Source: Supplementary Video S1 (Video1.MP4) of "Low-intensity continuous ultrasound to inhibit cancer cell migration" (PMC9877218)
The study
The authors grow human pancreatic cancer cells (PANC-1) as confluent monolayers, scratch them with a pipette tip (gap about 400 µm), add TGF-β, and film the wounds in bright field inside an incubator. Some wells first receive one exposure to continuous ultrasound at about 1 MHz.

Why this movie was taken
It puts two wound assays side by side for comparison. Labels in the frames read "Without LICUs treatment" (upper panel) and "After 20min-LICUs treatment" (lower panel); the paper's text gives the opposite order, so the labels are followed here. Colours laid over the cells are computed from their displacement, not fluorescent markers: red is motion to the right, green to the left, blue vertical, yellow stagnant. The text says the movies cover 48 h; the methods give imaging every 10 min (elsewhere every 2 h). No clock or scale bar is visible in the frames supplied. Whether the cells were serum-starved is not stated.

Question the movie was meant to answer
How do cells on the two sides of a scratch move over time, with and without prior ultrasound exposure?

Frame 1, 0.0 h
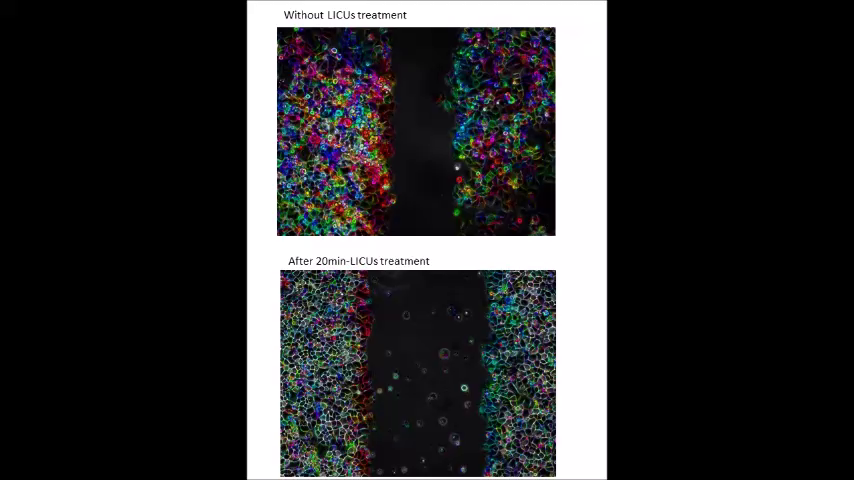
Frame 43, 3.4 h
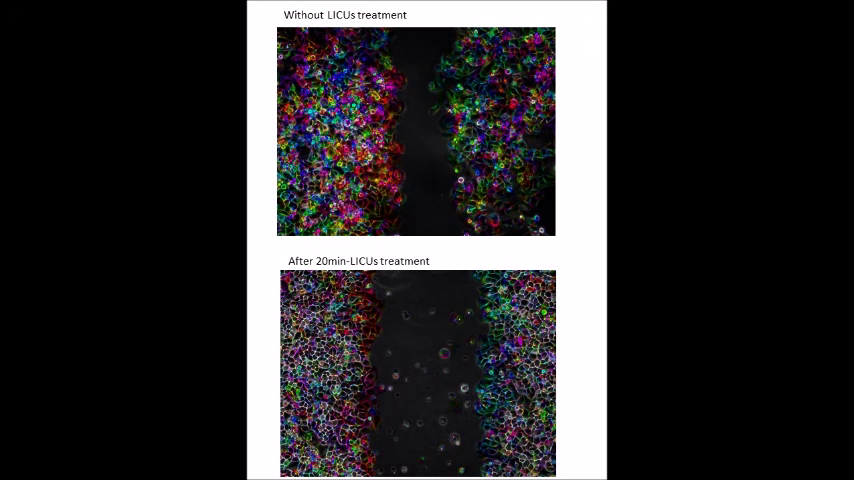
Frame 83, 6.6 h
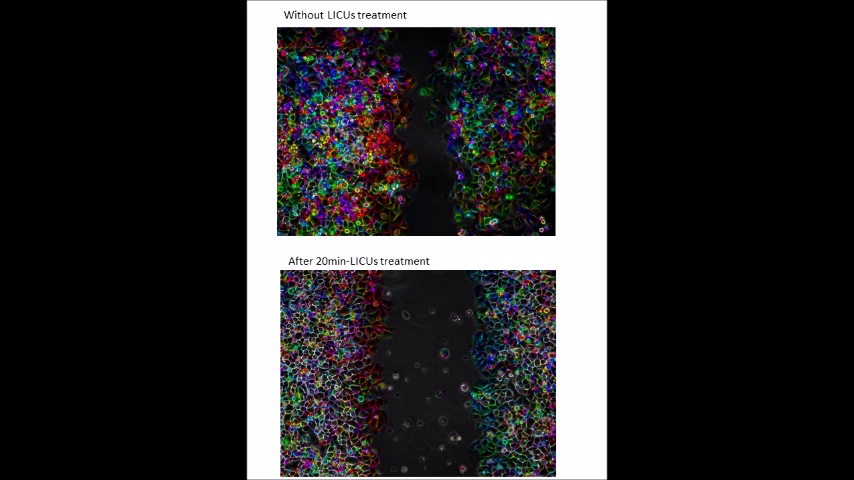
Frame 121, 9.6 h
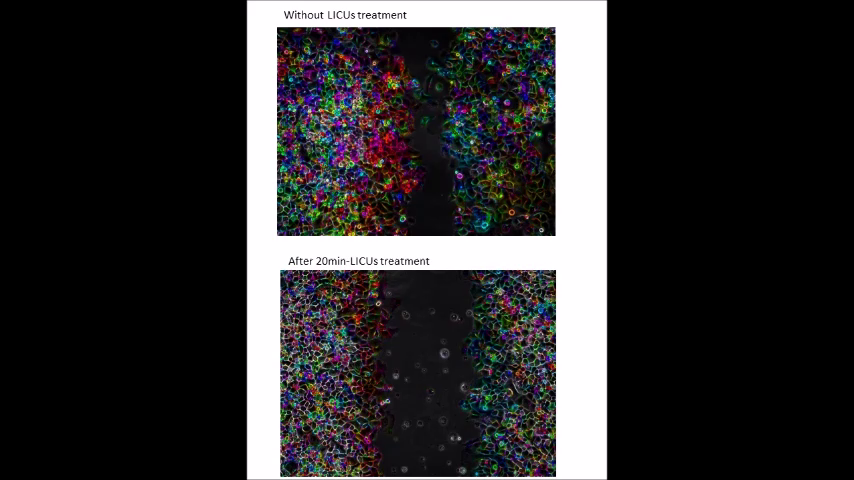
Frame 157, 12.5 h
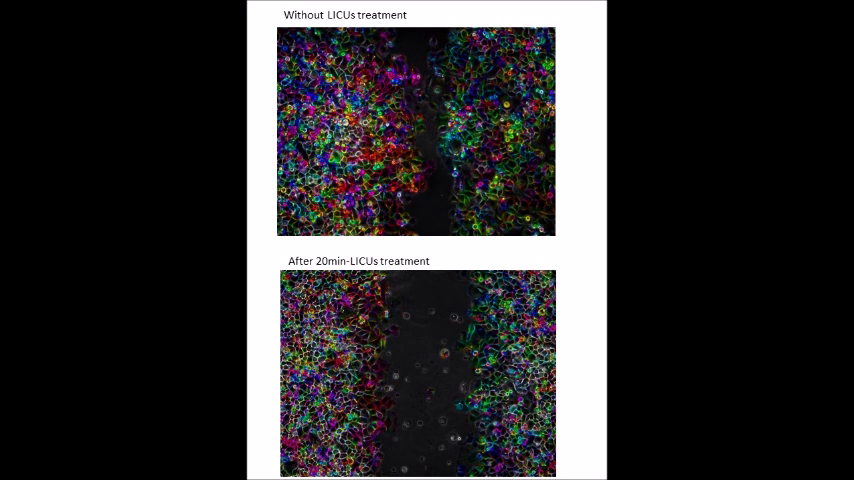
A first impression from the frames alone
Treated sheet barely advances as a body: a packed bulk stays near the original edge while a thin fringe of flattened cells closes the gap. Seen: the bright, tightly packed cobblestone zone on the left still ends close to the original scratch edge at 48 h. The advance is made by a fainter band of broad, spread cells beyond it. Inference: closure here may come mostly from cell spreading and a mobile fringe, with the bulk jammed. A fringe near its spreading limit, with no supply of followers, would also explain why these fronts slow while free edge remains. It is known that epithelial monolayers can jam at high density. The earlier notes attribute closure mainly to crawling and do not separate these two parts.

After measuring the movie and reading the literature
Deep wound cells stay; near-edge rows stretch out
In the one ultrasound-labelled wound, cells deeper than about six or seven rows showed almost no net movement in two days while nearer rows moved progressively more, and by 48 hours the extra covered area was matched mainly by more counted cells, although cells were probably somewhat more spread during the first day.

Not testable here: division (no marker), jamming proper (no reliable single-cell tracks) and an ultrasound effect (one well per condition, different densities). What can be tested is net flow, and roughly, area against cell number.

The first reader saw a packed bulk that stays put and a thin flattened fringe that closes the gap. The still interior is real. Debris shows no stage drift. Image velocimetry, checked on synthetic shifts, gives 0.5-1.2 px net displacement over 47 h for tissue more than about 45 px behind the left edge, and the right sheet mirrors it. Flow above 3 px is found in 0-3 of 18 row-windows there but in 18 of 18 near the margin. There is no break, however: displacement climbs 3, 7, 10, 14, 19 px over the last six or seven rows. The bright zone's edge was already at the same place at time zero, and tissue moved 10-14 px across it. It is where cells look different, not the rim of an immobile block.

Spreading is less clear-cut than either the first reader's view or my first version. By 47 h covered area had grown 1.60-fold (left) and 1.73-fold (right), counted cells 1.54-1.63 and 1.66-1.74, and area per cell was within 4% of its start in 18 of 18 sheet-by-setting tests. Pure spreading would have given only 1.10-1.22-fold more cells. Against this, a count-free texture scale suggests cells about 20% larger at the end, perhaps 35% relative to the far zone, and an overlay shows small cells merged at the start. At 18 h, when most front advance was over, area per cell was up 10-18%, though far-zone counts also read low. So: probable spreading first, then refilling with cells while the fronts slowed. That sequence argues against a fringe with no followers. Few cells crossed from the interior, so division near the edge is the likely source, but this is inferred.

A still interior is not peculiar to ultrasound: the untreated left sheet has one too; the untreated right sheet was too irregular to use.

The paper mentions 6-8 moving rows in normal wounds and calls treated sheets 'single bodies'; its six figures give no depth profile or area budget. Still, dense interiors with active edges, and slowing as division crowds cells, are known in other epithelia (PMC7498264; PMC5990758). This is a new instance of a known behaviour and corrects the fringe-only account for this one well.

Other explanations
1) First reader: closure mainly by spreading, fringe near its limit, no followers. For: front row enlarges by 6 h; area per cell +10-18% at 18 h, when most of the front advance is already done; texture wavelength stays above start, and calibrated with far-zone scaling could put about half or more of the area gain in cell size; visible large cells at the margin. Against: 18 of 18 segmentations give area per cell within 4% of start at 47 h; pure spreading predicts x1.10-1.22 cells against x1.54-1.74 seen; tissue from 6-7 rows does follow. About 0.25 as the main source by 48 h; as a sizeable part of the first 18 h about 0.6.
2) The bright/dim boundary is largely optical or colour coding. For: present at t=0, fixed while tissue crosses it, margin cells coloured red at t=0. Against: raw Fig 3C also shows a dimmer margin, as flatter cells would. About 0.5; it does not touch the flow result.
3) Ultrasound specifically freezes the interior. Against: untreated left sheet also has summed flow of -0.7 to +1.2 px at x55-65, against 30.6 at its edge x115. About 0.1 but n = 1 well each and starting densities differ.
4) PIV blind in the bulk. Against: synthetic shifts recovered, three lags agree, and a dark hole in the bulk stays near its place. It cannot exclude random neighbour exchange, so jamming proper is untested.

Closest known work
Nearest, opened in passages: PMC7498264 (eLife 2020), freely expanding MDCK tissues: edge and interior decoupled, cores of large tissues dense and almost quiescent, boundary zone with many G2 cells. Same: still dense interior, active edge. Differs: no scratch, millimetre tissues, cell-cycle marker. PMC5990758 (2018), opened in passages: far from the front velocity is still zero and density unchanged, near it density falls and velocity rises; division raises density, leading to jamming and slower migration. Same gradient and slowing argument; division-inhibited strips. PMC4208362 and PMC4506581 (openings only): edge position alone does not separate motility from proliferation in scratch assays. Left as new: only the depth profile and the approximate area/cell budget for this PANC-1 ultrasound movie.

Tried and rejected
First area binning with medians and a tight mask replaced by finer bins and a front-bounded mask. Colour channels as lagged copies: not so. First front tracker crashed, rewritten. Bright-body detector found nothing at the first threshold; the repeat gave more bright bodies near the edge (up to about 2 per 15-px column per frame, left bulk 0-0.2) but mixes dividing and dead cells and debris and may miss bodies in the bright bulk, so it is not used as evidence of division. White margin spoiled some upper-panel plots in checks. Untreated budget was followed only to 12 h: area x1.80, cells x1.88, but far-zone count drifted up 16%. Against my first version: the standard segmentation compresses area changes (1.59 read as 1.44) and merges small cells at t=0; finer settings removed most of the compression and kept the end result but strengthened the case for early spreading. Area per cell at 17-19 h had CIs of 0.97-1.25 left and 1.01-1.21 right.

